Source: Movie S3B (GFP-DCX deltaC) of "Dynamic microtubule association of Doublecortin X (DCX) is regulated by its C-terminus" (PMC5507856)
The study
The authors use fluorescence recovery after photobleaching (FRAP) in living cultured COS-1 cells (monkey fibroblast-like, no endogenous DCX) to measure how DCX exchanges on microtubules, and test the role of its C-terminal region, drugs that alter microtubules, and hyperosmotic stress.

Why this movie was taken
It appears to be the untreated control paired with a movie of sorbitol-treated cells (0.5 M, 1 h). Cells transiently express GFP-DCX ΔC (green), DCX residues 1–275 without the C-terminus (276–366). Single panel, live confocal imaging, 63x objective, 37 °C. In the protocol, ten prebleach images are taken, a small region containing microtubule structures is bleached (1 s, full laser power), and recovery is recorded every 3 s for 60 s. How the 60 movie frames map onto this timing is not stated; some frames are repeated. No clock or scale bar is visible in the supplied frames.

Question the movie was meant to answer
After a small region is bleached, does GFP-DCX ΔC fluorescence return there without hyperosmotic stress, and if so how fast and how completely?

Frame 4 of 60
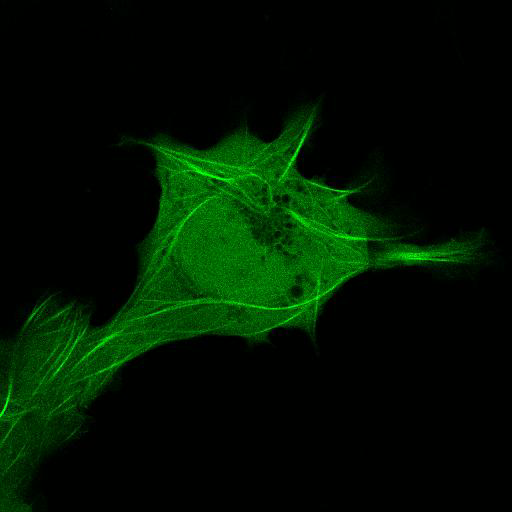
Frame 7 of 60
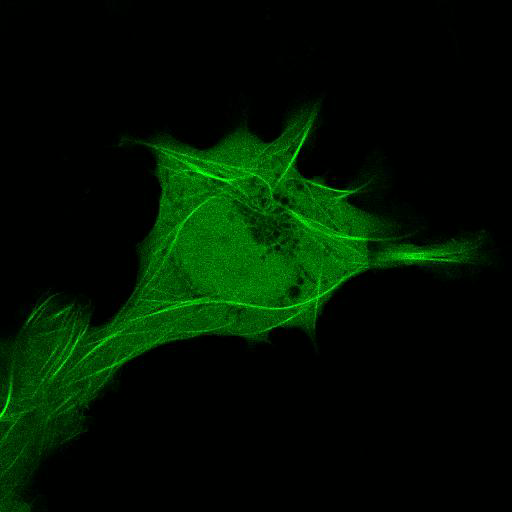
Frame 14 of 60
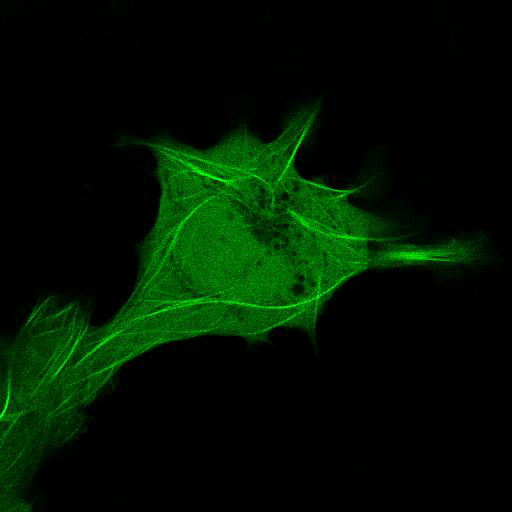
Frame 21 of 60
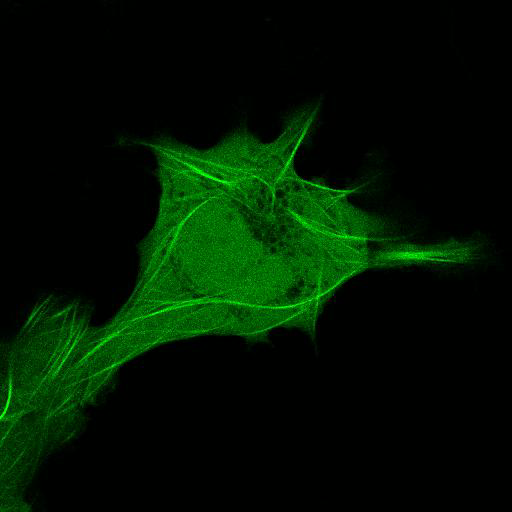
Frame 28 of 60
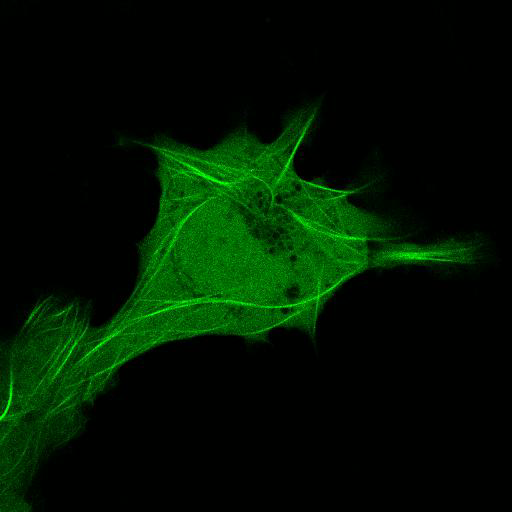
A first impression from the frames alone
Microtubule-bound and diffuse GFP-DCX ΔC recover nearly in lockstep. The frames show cables and haze both falling to about 70–75% and both reaching about 87% by frame 7, while the cables keep their course. A slow unbinding step should leave dark cables in a refilled haze, and no such stage is seen. At frame 21 the cables are at about 94% and the haze at about 97%, a gap too small to establish a slow fraction. Inference: binding without the C-terminus is so brief that diffusion of free molecules sets the pace. Alternatively, free protein in the optical section dominates the cable signal. The recovery half-time would then reflect spot size and free pool rather than microtubule affinity, which matters for comparing constructs and treatments.

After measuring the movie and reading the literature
Cables refill with haze, but not everywhere
In this one cell the bleached microtubule cables refill nearly in step with the surrounding haze, but a second untreated cell with the same tail-less doublecortin shows a structure that stays dark while the haze around it refills, so the pattern is not a general property of the protein.

Counter-evidence first. The first reader saw bleached cables and haze refill together in a cell expressing doublecortin without its C-terminal tail, with no stage of dark cables in refilled haze. In the second untreated cell of the same construct that stage exists: bright pixels regained 43% of their loss by frames 11-20, dim pixels 80% and the surrounding ring 98%. None of 99 unbleached boxes in that cell matched the gap up to frame 30. Lockstep therefore holds in 1 of 2 untreated ΔC cells.

In the movie itself the description is largely right. Haze stood at 0.73 and raw cable at 0.74 after the bleach, and both at 0.87 by frame 7. Raw values test little, since haze is 72% of the cable signal. With haze removed, cables still recovered early: gaps were 0.01-0.05 over a 30-pixel radius, where synthetic slow cables would have shown. Within 16 pixels, cables trailed by 0.07-0.13 for three frames and by 0.08 again at frames 11-20, and a late cable deficit remains. The bright/dim test found no gap here, but its control scatter is wide.

The bleach spread outward. Rings 60-95 pixels away dimmed after the bleach in 3 of 4 DCX cells, marginally in the fourth, and not in tubulin bundles, where a dark gap persists. This shows a diffusing pool. It does not show that bound protein keeps pace with it.

The best reading for this cell is diffusion-coupled recovery with brief binding, about 55% likely. The mechanism is inferred; bleach radius, expression level and GFP alone in these cells were not testable. It is not a rule for ΔC. The claim that half-time reflects spot size rather than affinity fails as stated: nocodazole shortens ΔC recovery from about 8 to 2.5 s, so binding slows it, and effective diffusion itself depends on the bound fraction.

The paper plots whole-region recovery for this cell and pools it, with incomplete ΔC recovery, which agrees with a slow fraction. Its zooms show joint refilling without comment. Bundle thickness made no difference for ΔC, and free GFP recovered about twice as fast as full-length protein in neuroblasts. The theory is known (PMC8205911). What remains new is a small cable-versus-haze measurement, in four DCX cells, in which the two untreated ΔC cells disagree. It is a modest caution about reading whole-spot half-times as binding rates.

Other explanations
(1) Haze dominates the raw cable signal: true for raw values (72%), and sufficient for the raw lockstep; the haze-subtracted and contrast measures still recover early in this cell. About 0.20 as the main cause. (2) 'Haze' is full of unresolved microtubules, so the pools are not separated: not excluded, about 0.10. (3) Reaction-limited binding with a slow bound fraction, the paper's reading: supported in the second ΔC cell and by the incomplete recovery plotted for ΔC (0.72 in Fig. 4C, 0.86 in Fig. 6C); in this cell a dominant slow pool is excluded at 30 px but a minority is not. About 0.15 for this cell, and the better account of the other. (4) Movement or display artefact: the unbleached part of the same cable changes by 20-50% in excess and control boxes drift by up to 12% late, so late values are unreliable; the second cell's lag is beyond movement in its controls up to frame 30.

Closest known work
Nearest opened: PMC5507856 (source), same data, whole-ROI kinetics; same fast recovery, but no cable-haze split. PMC8205911 (opened in part): theory of reaction-limited and effective-diffusion FRAP, with the warning that exponential formulas mislead for diffusion-based recovery; same principle, no DCX. PMC9122500 (opened in part): DCX C-tail and lattice binding, cites the source's ΔC result; no FRAP split. Not opened: PMC4932628 (tau mobility by FRAP, abstract), PMC6451077 (pixel-based FRAP model, abstract). Left as new: only a cable-versus-haze measurement for DCX in four cells, with disagreement between the two untreated ΔC cells. Search covered open titles and abstracts only.

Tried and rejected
Exponential fits of tracked excess: unstable. Gaussian fits beyond frame 5: degenerate, replaced by rings. Relaxation-rate bootstrap: too wide, replaced by synthetic cables. Darkest-ratio bleach search: picked moving edges in two movies. Bright/dim box split without controls: partly regression to the mean, so repeated with unbleached boxes; usable in the second ΔC cell, weak in the main cell, too few controls in sorbitol (4) and WT (7). The claim in my first report that other DCX movies behave similarly is withdrawn.

